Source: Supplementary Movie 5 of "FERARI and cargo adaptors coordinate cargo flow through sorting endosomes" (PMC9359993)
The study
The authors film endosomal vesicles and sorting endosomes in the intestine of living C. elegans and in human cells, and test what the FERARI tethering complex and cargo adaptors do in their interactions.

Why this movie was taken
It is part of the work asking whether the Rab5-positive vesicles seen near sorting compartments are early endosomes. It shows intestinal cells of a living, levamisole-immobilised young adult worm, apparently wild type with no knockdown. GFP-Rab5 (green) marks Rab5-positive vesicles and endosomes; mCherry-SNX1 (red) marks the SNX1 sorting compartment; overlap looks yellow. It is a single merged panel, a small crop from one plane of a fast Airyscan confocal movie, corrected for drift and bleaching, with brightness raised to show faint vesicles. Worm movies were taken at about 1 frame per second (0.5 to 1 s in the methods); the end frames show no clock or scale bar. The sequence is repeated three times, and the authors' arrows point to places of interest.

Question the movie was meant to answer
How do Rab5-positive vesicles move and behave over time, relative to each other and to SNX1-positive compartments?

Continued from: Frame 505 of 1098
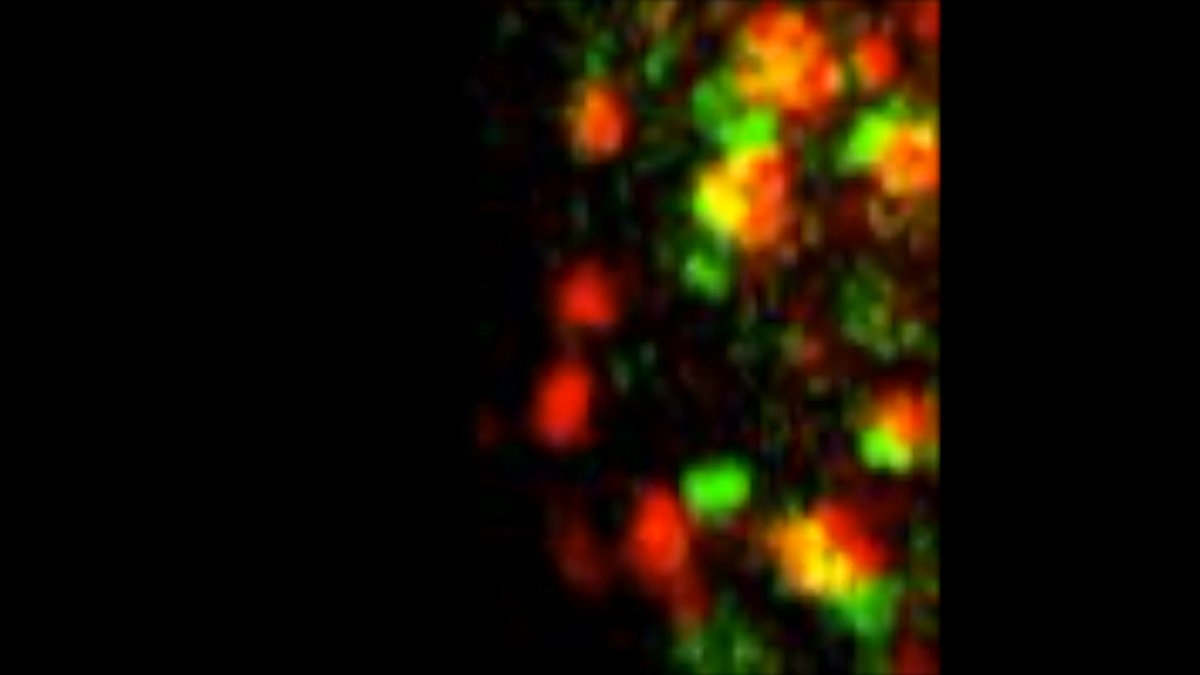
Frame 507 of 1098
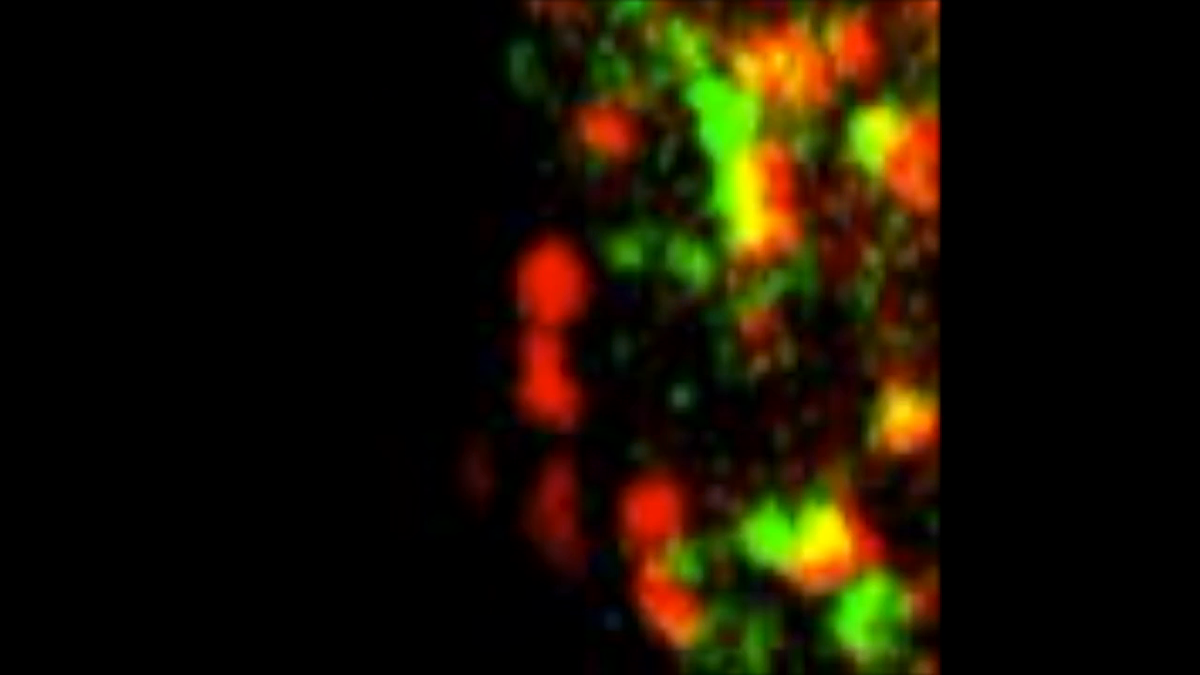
The endosomes did not make this jump. Every Rab5 and SNX1 organelle changes place at once, and the arrangement returns to the one I first described: the elongated Rab5 region again grades into the upper mixed endosome, and the large Rab5 body again sits against the lower one. This is the recording starting its repeat, so it shows no new fusion, docking or transport.

Comparing the true end with this start gives the net outcome. Two faint Rab5 vesicles became one, which visited the border SNX1 compartments, left them without lasting Rab5 gain, and was most likely absorbed by the large Rab5 body. That body left the mixed endosome, met its SNX1 neighbour repeatedly and finished compact and strongly Rab5-positive. Rab5 membranes therefore seem to fuse with Rab5 membranes, while contacts with SNX1-only compartments are reversible, although cargo exchange through a brief pore would be invisible.

The changes at the upper mixed endosome fall at the very end, so their persistence cannot be tested. Repeated behaviour from here is not independent evidence.

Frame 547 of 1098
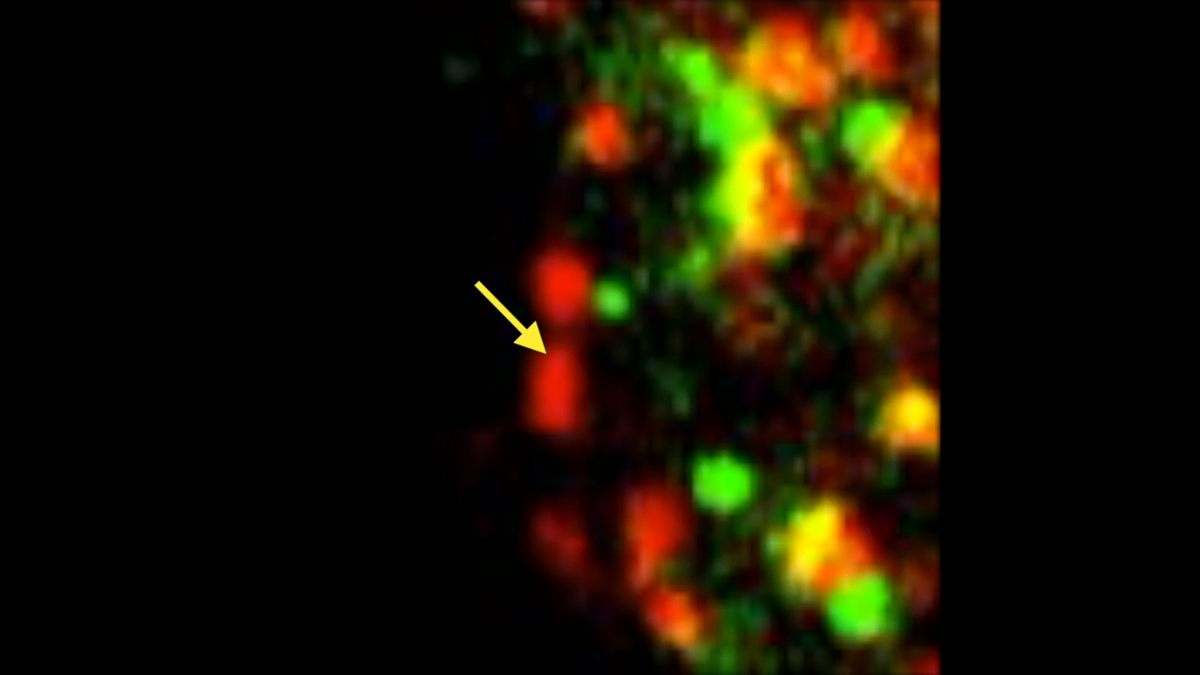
This is the same early episode replayed, so it adds detail but no independent evidence. The two Rab5 vesicles meet in a clear order: one reaches the upper border SNX1 compartment's flank first, and the one beneath the small SNX1 compartment above then sends a thin extension toward it. They join as a two-lobed chain, which shortens into one brighter vesicle as both separate puncta are lost. Their Rab5 roughly adds up, which favours fusion over fresh Rab5 recruitment or a focus change. The joined vesicle stretches along the flank again and rounds into a compact sphere. The SNX1 compartment gains no lasting Rab5, so it may only provide the place where the vesicles meet.

The large Rab5 body separates from the mixed endosome early, a dark line widening into a gap, and only afterwards becomes compact and bright. That order looks like release followed by relaxation into a sphere.

Its SNX1 neighbour briefly joins the compartment below in a curved band, then narrows again between them as a small Rab5 patch there fades. This could be a transient SNX1 tubule or simple apposition.

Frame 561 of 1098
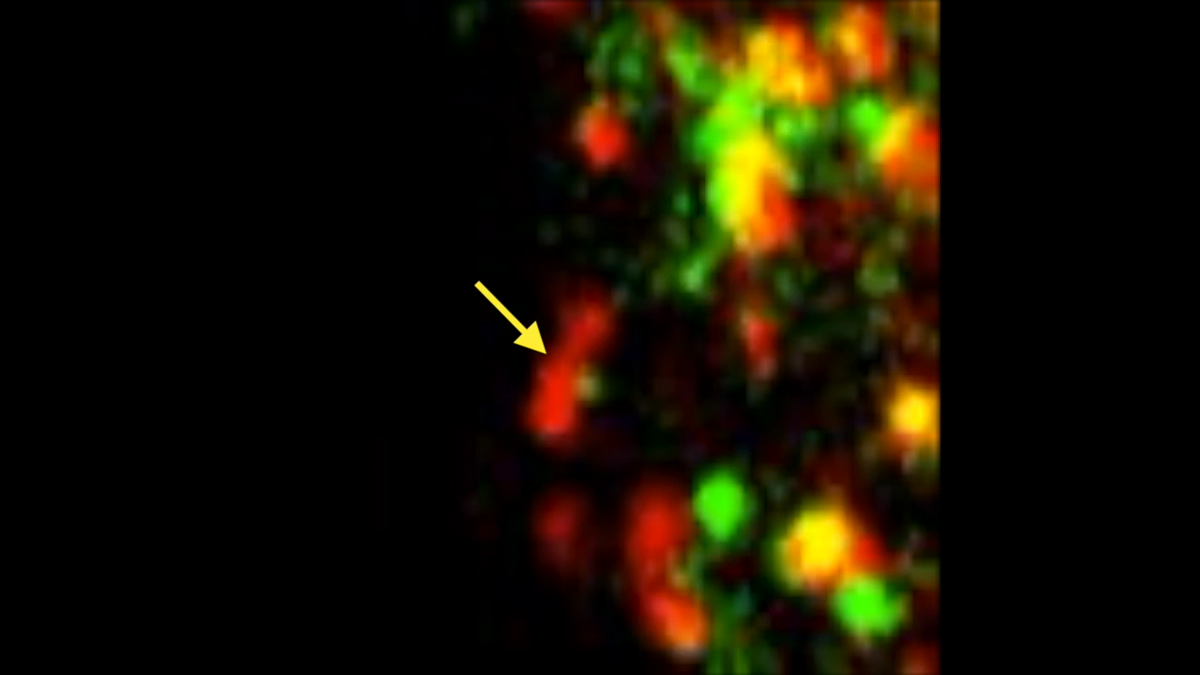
In this replay of an episode already described, the small Rab5 vesicle moves along SNX1 membrane in two phases. It first presses into the upper border compartment and quickly reaches the junction with the lower one, as the upper compartment swings inward and briefly dims. It then creeps down the lower compartment's flank while the SNX1 pair, now looking continuous, barely moves. I earlier suggested that moving membrane carried it; that may explain the fast phase, but the slow slide needs something else, such as successive tethers or a motor pull.

The vesicle stays faint after the upper compartment's SNX1 signal recovers, so a shared focus shift cannot explain all its dimming. It may sit deeper, or have reversibly lost Rab5, since it brightened again later in the first pass.

The large Rab5 body stretches toward the mixed endosome, then rounds up against its SNX1 neighbour, again without mixing.

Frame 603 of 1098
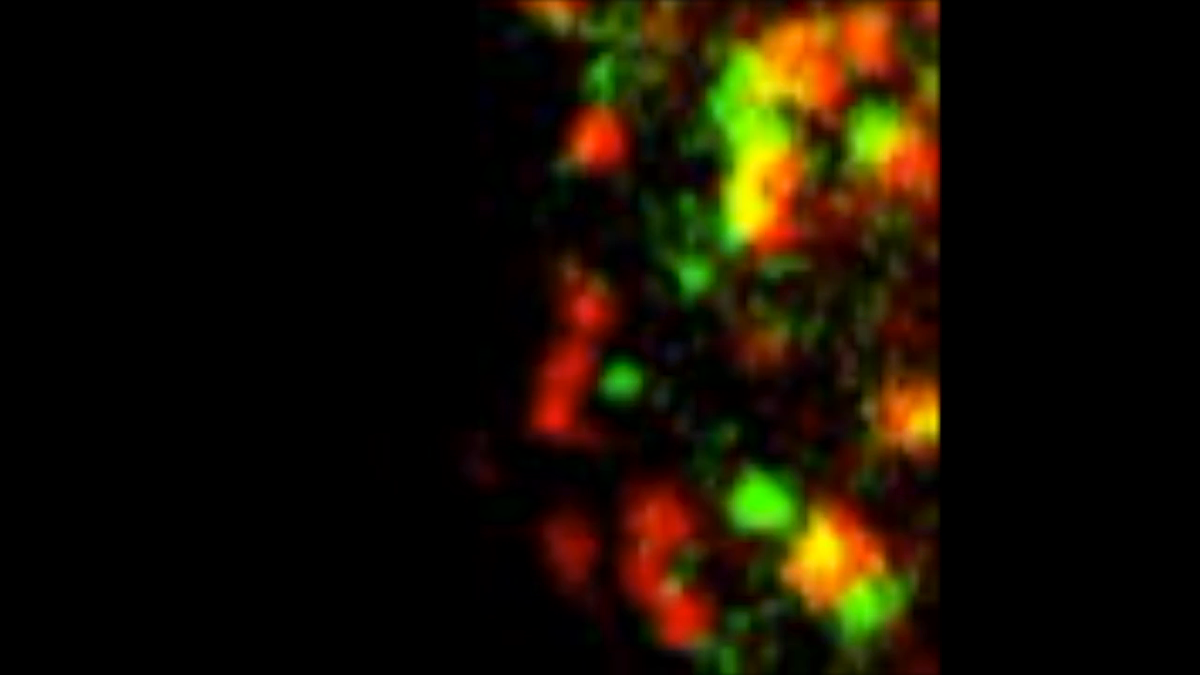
In this replay, the small Rab5 vesicle reverses its slide along the border SNX1 pair before letting go. It climbs from the lower compartment back toward the junction with its signal overlapping SNX1, edges off, touches again with a short tail pointing away, then stands clear as a bright sphere. The back-and-forth suits loose tethering or opposing motor pulls better than the single steady pull I suggested for its downward creep. The vesicle carries off no detectable SNX1, so the mixed signal at contact was probably mostly overlap of neighbouring membranes rather than lasting exchange; unlabelled cargo could still have passed.

The SNX1 pair starts to narrow at its junction before the vesicle's final touch, when the vesicle lies about one vesicle width away on the lower compartment. The constriction is therefore not directly at the contact site, and it may simply be the two compartments moving apart.

The large Rab5 body flattens against its SNX1 neighbour, then releases and widens toward the mixed endosome, keeping strong Rab5.

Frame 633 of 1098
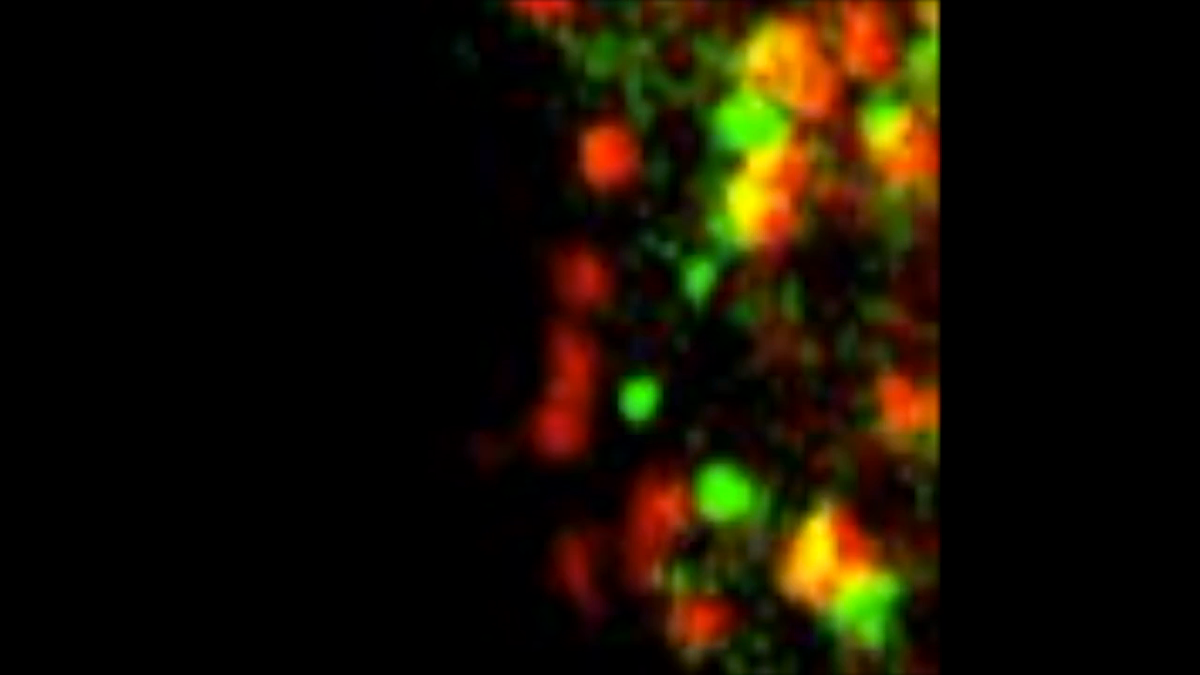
In this replay, the small Rab5 vesicle needs more than one outward stretch to leave the border SNX1 pair. It returns near the flank, extends a tail away from it, and relaxes into a rounder shape still nearby. It then elongates again in roughly the tail's direction and ends clear, compact and brighter. A loose tether resisting intermittent motor pulling would explain this; a narrow gap beside the SNX1 membrane favours tethering over fusion.

The large Rab5 body rounds up, sends a bridge to the mixed endosome, then withdraws it as a short lobe. Only after that gap opens does the faint strand appear beside the mixed endosome, as the lobe disappears. I suggested the strand might be a broken bridge; a packet pinched from the lobe, a second reach or a passing vesicle now fits better. The strand fades without visible Rab5 gain, so transfer is unproven.

The curved SNX1 band below parts into two bodies, favouring apposition or a temporary tubule.

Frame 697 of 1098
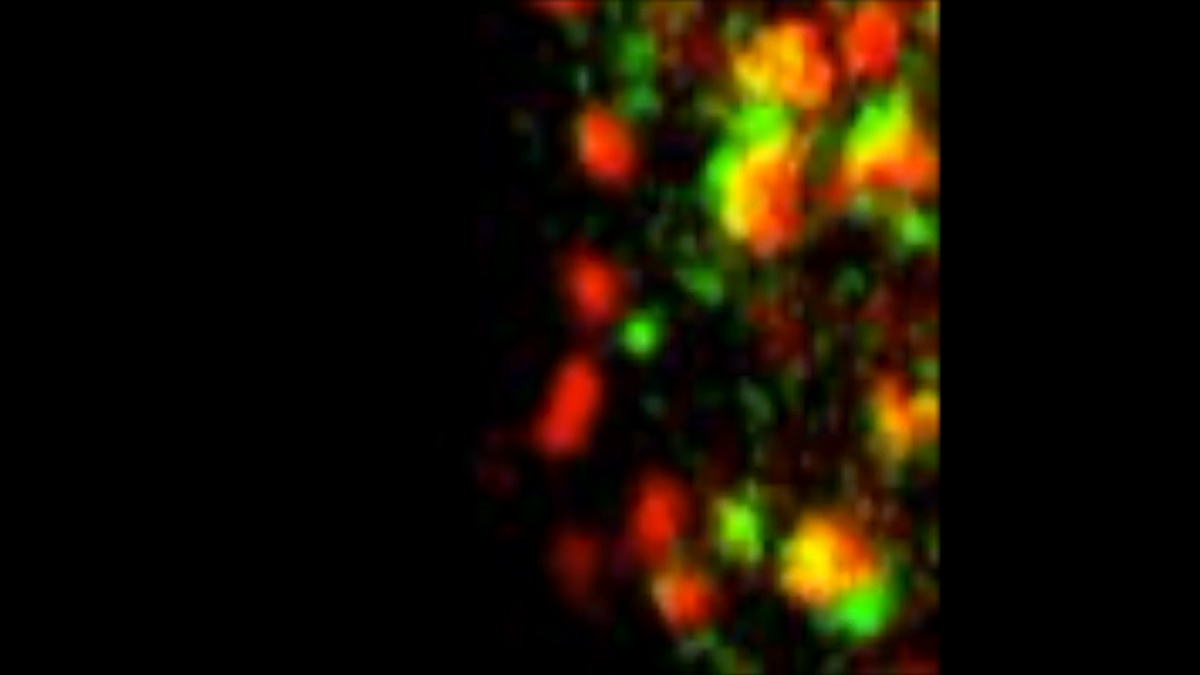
In this replay, the small Rab5 vesicle makes one quick run and then a long stay. It stretches and dims along its direction of travel, parallel to the lower border SNX1 compartment, and becomes compact again near the gap. It then shifts only slightly, first toward the lower compartment and then toward the upper one. Probably a motor delivers it and weak tethers or a crowded cytoplasm confine it there; a narrow gap and retained Rab5 argue against fusion.

The large Rab5 body presses against its SNX1 neighbour, lets go, and then comes back against it. Its SNX1 tinge appears just as it parts from this second contact and remains when a gap is open, so in-plane overlap with that neighbour does not explain it. SNX1 picked up at the contact, SNX1 recruitment or membrane above or below remain possible; nothing here separates them.

The rounded Rab5 body in the upper cluster spreads early into a crescent along the mixed endosome, consistent with either close adhesion or a shared membrane.

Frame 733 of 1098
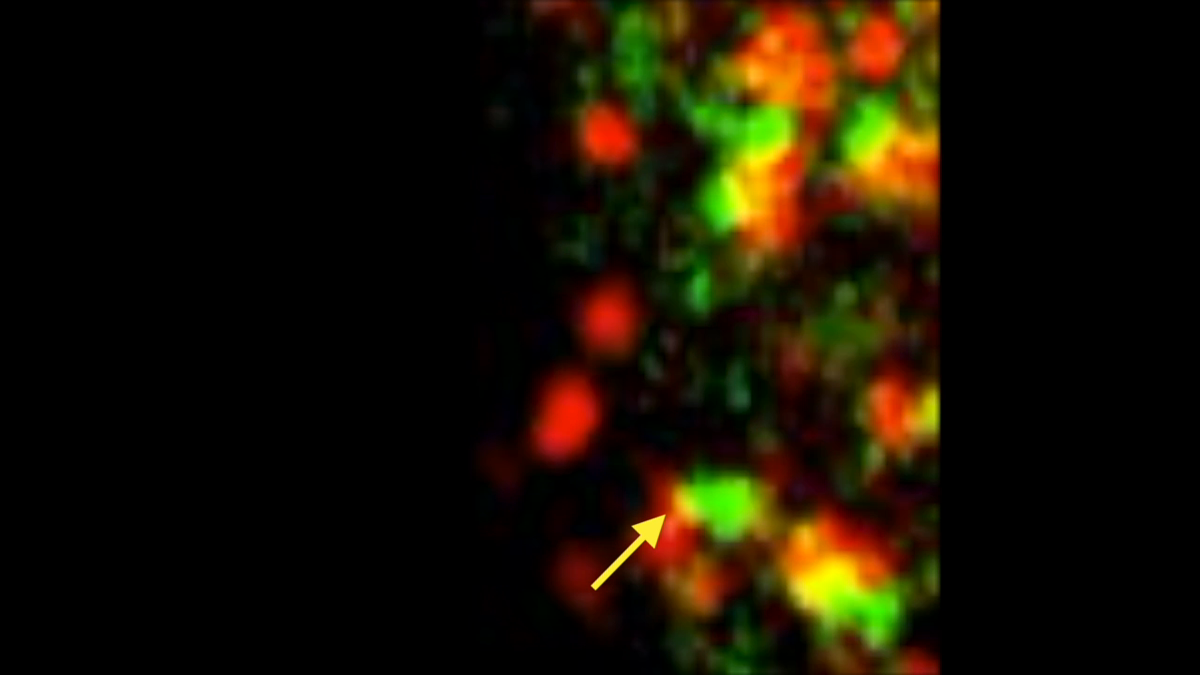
In this replay, the large Rab5 body recovers before the small vesicle leaves the border SNX1 pair, so that vesicle cannot have supplied the early gain. The body brightens and enlarges quickly and loses some of its SNX1 tinge, while its SNX1 neighbour dims and lengthens. The border compartments stay bright, so a shared focus shift is unlikely; local movement in depth or reversible Rab5 recruitment fits better.

The small vesicle lingers near the gap, then stretches and dims midway toward the body, probably pulled by a motor. A dark line still separates the body from its SNX1 neighbour then. In the very next image the vesicle is gone and a lobe fills that line on the body's SNX1-facing side, while the body makes a second, sudden gain of Rab5 of about the vesicle's size. This order and amount favour fusion of the vesicle with the body over the body stretching by itself. The lobe is visible as a separate bulge at first, so docking comes before any full mixing.

In the upper cluster, the Rab5 crescent breaks into a cap and a flank patch, suggesting separable domains or vesicles.

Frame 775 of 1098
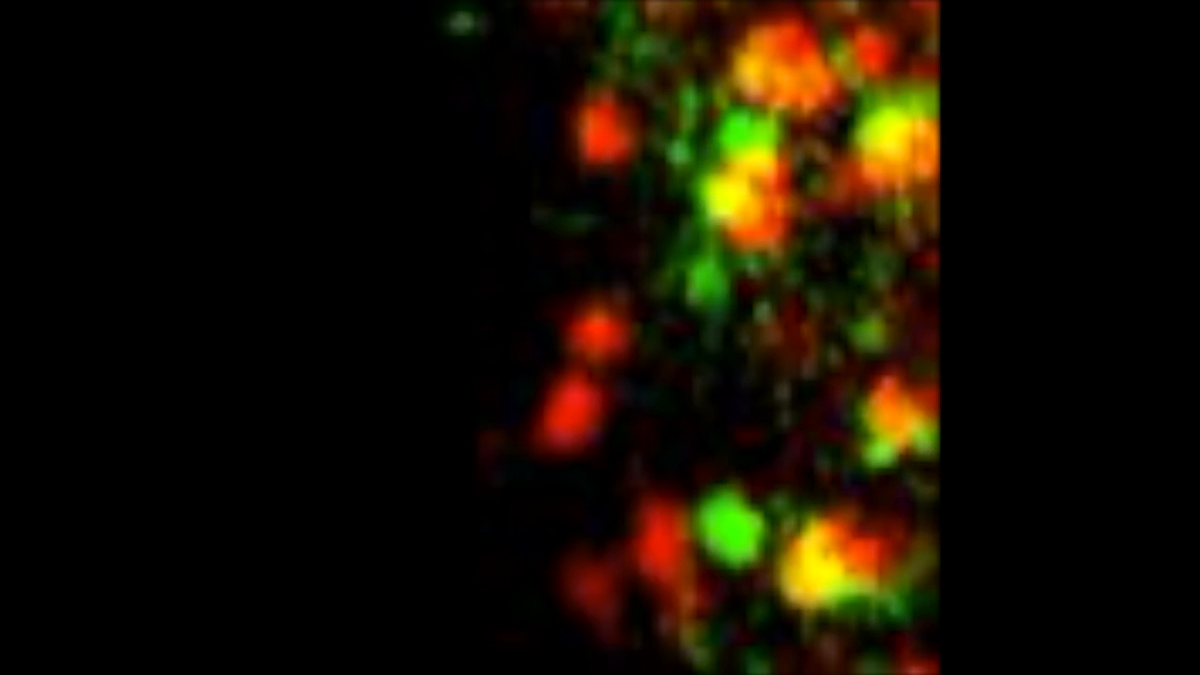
In this replay, the lobe left by the small vesicle disappears into the large Rab5 body within two or three images, and a single compact sphere pulls away from the SNX1 neighbour. The Rab5 membranes stay together while the contact with SNX1 breaks and a dark gap opens, so the two contacts have different outcomes: probable fusion with Rab5 membrane, release from the SNX1 neighbour.

The body then explores slowly. It presses back, slides along the flank, reaches a thin Rab5 bridge to the mixed endosome, points toward the SNX1 neighbour again and rounds up between them. Weak tethers and changing motor pulls would explain this alternation. The neighbour's SNX1 signal recovers while the body stays bright, favouring local movement in depth over SNX1 loss.

The lower mixed endosome's Rab5 lobe is already fading before the bridge forms, so the bridge did not trigger that change. Its overlap zone ends facing the body, which suggests rotation or domain rearrangement.

In the upper cluster, the flank patch blends with SNX1 while the cap stays Rab5-only, supporting separate domains or vesicles. The far endosome's broad overlap appears only at the end, too abruptly to demand gradual maturation.

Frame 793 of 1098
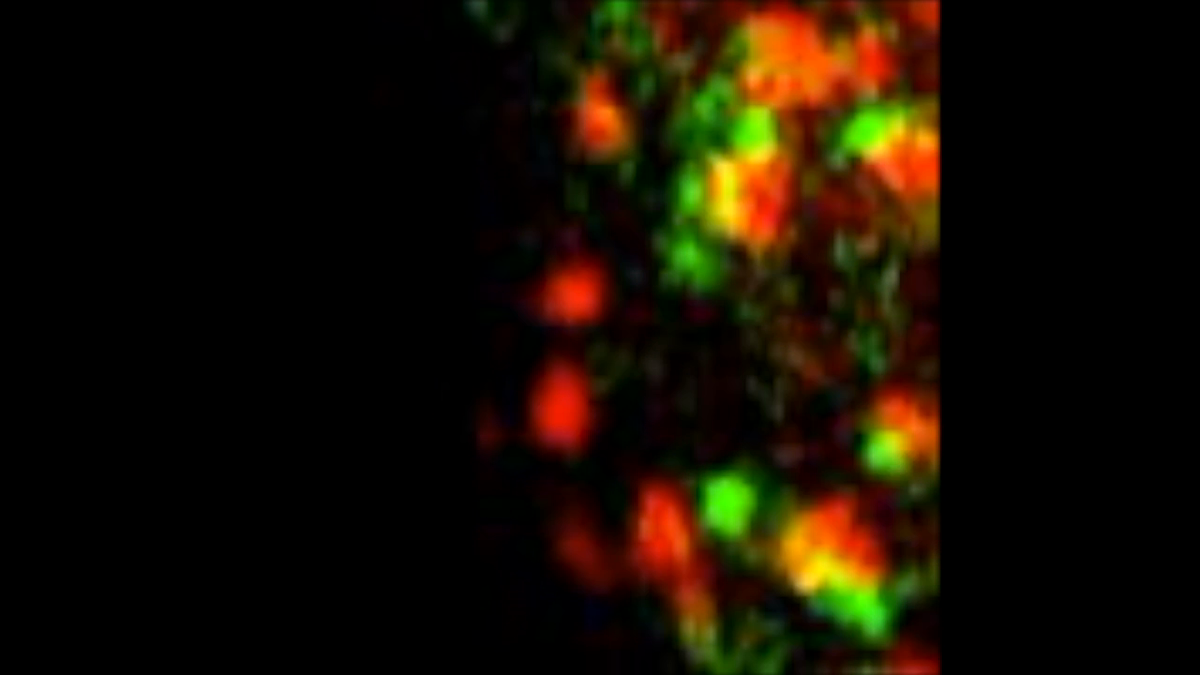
In this replay, the mixed endosomes separate their Rab5 and SNX1 signals gradually and then sharply near the end. The far upper endosome's Rab5 cap starts to emerge early, while the lower endosome's outer lobe strengthens only as its overlap zone shrinks. Rab5 shifts in opposite directions on these two endosomes, so a uniform offset between the markers cannot explain it. The sharp final step comes as the whole field shifts, however, so that part probably reflects tissue movement or a change in depth; domain rotation or sliding of touching organelles could explain the gradual part.

The large Rab5 body stretches obliquely toward the mixed endosome, narrows, rounds up and moves along its SNX1 neighbour without mixing, as a motor pull against a loose tether would produce. At the border, the SNX1 pair nearly touch, and their gap opens only in that field-wide step.

Faint Rab5 puncta appear late near the upper mixed endosome, but a Rab5 strip also emerges beside it as its overlap narrows. The vesicles I described as gathering may therefore include membrane belonging to, or leaving, that endosome.

